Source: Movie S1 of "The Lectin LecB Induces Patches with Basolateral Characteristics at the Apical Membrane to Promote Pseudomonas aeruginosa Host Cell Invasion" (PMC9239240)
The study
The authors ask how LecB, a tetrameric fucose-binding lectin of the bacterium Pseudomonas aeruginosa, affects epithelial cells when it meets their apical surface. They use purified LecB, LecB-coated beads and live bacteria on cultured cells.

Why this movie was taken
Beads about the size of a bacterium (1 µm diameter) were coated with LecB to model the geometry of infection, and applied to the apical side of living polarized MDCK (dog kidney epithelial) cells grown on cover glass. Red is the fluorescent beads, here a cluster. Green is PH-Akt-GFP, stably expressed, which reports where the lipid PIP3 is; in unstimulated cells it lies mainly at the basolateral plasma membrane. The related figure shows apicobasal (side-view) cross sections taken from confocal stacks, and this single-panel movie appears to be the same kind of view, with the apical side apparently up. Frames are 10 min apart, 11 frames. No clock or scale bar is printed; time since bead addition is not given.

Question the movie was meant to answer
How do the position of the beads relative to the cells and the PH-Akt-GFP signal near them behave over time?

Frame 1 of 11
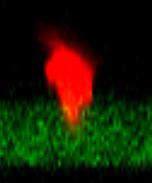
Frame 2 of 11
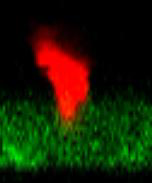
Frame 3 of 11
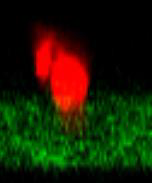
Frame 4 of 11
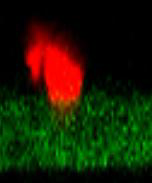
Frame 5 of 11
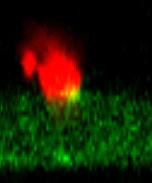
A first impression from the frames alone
A long silent contact gives way to an abrupt, fast-spreading PIP3 response. Frames show: frames 1-4 have no reporter enrichment at a contact that already exists. A bright patch appears in frame 5, covers most of the lower end in frame 6 and about two thirds of the cluster in frame 7. Established: LecB is multivalent, and PI3-kinase signalling can be self-reinforcing. Inference: the response behaves like a threshold switch rather than growing in proportion to adhesion time. The broadening of the bead base in frames 3-4, just before onset, suggests that spreading of the glycan contact past a critical area sets the trigger. The delay seen here is a minimum, because the time of bead addition is unknown.

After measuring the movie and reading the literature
Signal appears late under beads; trigger untested
In the one recorded event, a clump of lectin-coated beads sat on a cell for at least 30 minutes before a signalling lipid lit up beneath it, but the movie cannot show that contact had to pass a critical size.

When beads coated with LecB touch the apical side of an MDCK cell, does PIP3 rise at once, or wait and then fire? The material is one event in one movie, with no control movie. The tests that could show a threshold switch (many contacts, faster 3D imaging, varied ligand, inhibitors) cannot be run here.

Seen: it waits. For four frames, spanning 30 min, green at the contact is close to the level elsewhere in the cell. In frame 5 a compact spot at the lower right of the cluster more than doubles the lateral maximum. It then covers 28% and 56% of the bead area. The result holds at five thresholds, and saturated red without green in frames 1-4 excludes bleed-through. Two limits apply: a patch below about 30% of the frame 5 signal would be missed, and frame 1 is marginally above background.

Untested: the cause. The reader proposed that contact broadened past a critical area. The base does blunt, from 16 to 34 px over frames 2-5, and width at the cell surface rises from frame 2 to 3 in 13 of 15 measurement settings. But from frame 2 to 5 that width falls in 9 of 15, and bead area below the surface is lowest or tied lowest at onset in 15 of 15. The tip withdraws as the base blunts. When the patch expands in frame 6, the base is narrow again. A slice with strong axial blur measures contact poorly, so this makes the area trigger unsupported rather than excluded.

Nor is a switch shown. Growth steps after onset are about equal, with saturation in the last frames; at 10 min sampling a rise lasting minutes looks abrupt. The cluster picture is stable across onset but changes from frame 5 to 6, so part of the spread may be a changing slice.

The source paper already prints the event: Fig. 2C has no patch at 0'-20' and one at 30', and Fig. 2D counts patches over six hours after a lag, with control beads tracking LecB beads at first. The text calls the signal transient and prior to uptake and infers PI3K-caveolin-1 feedback, without discussing the wait in its bead section. The nearest outside paper, on macrophages, already separates binding from initiation with coated beads and links initiation to ligand spacing.

My reading (inference): a waiting time of unknown cause before local PI3K activation, followed by wrapping. The delay is real in 1 of 1 event, already visible in the paper, and the threshold is unsupported.

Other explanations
1. Contact-area threshold switch (first reader), about 8%. For: base blunts in frames 3-5; surface width rises from frame 2 to 3 in 13 of 15 settings; the paper infers PI3K-caveolin-1 positive feedback. Against: bead area below the surface is lowest or tied lowest at onset in 15 of 15 settings; growth steps about equal; the base is narrow again in frame 6 when the patch expands. Not excluded, because area in a single axial slice is a poor measure of contact.
2. Patch began outside the plane, or the slice of the cluster changed, about 18%. For: spot starts at one corner; red changes from frame 5 to 6 (0.85). Against: red stable across onset, frames 4-5 (0.96). It explains the apparent speed better than the delay.
3. No close apposition in frames 1-4 (axial blur, glycocalyx), about 12%. For: green is not excluded from the overlap in frame 1 (63 against 53 laterally) or frame 4 (65 against 46). Against: it is lower in frames 2-3 (41 against 56, 42 against 60), and the cluster stays for 30 min.
4. Bleed-through or display artefact, below 2%.
Related: soluble LecB raises phospho-PI3K by 5 min in the Fig. 1E blot and the mean Rac signal at 5 min is already higher in Fig. 3A (only 1 h is marked significant). This weakens slow chemistry as the cause, but ligand presentation differs.

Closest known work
PMC9239240 (source, opened): the same event in Fig. 2C; it lacks only comment on the delay.
PMC8175083 (opened), nearest outside paper: macrophages and ligand-coated beads; separates binding from initiation (95% against 61% of contacts initiate for tight against spaced ligands), shows more PIP3 reporter at tight-ligand cups, and discusses an all-or-none threshold citing Zhang 2010 (not opened). Same: contact alone does not guarantee a response. Differs: phagocyte, antibody ligand, many events, ligand spacing tested.
PMC12444860 (opened): PH-Akt-GFP pulses on neutrophil phagosomes, including 1 µm beads; same reporter and transience, but pulses follow uptake.
PMC3320588 (passages opened): pili binding to apical N-glycans activates PI3K/Akt and entry; no delay per contact in those passages.
PMC4761886 (abstract only, not opened): apical PIP3 and entry in MDCK.
Left as new: only an uncommented 30 min interval in one published event.

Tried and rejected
Bleed-through: rejected. Weak early signal: none clear, sensitivity limit about 30%. My own first statement that width at the surface is flat held only at some settings; the 15-setting check replaced it with a mixed result. Overlap falling to onset held in all 15. Accelerating growth: not seen, but three points with saturation cannot exclude it. Apparent rise of the lateral cell surface from row 106 to 97 over frames 1-5: noted, not pursued; fixed-surface settings in a check cover it. Literature searches for a lag before PIP3 at an epithelial lectin contact found no direct match.

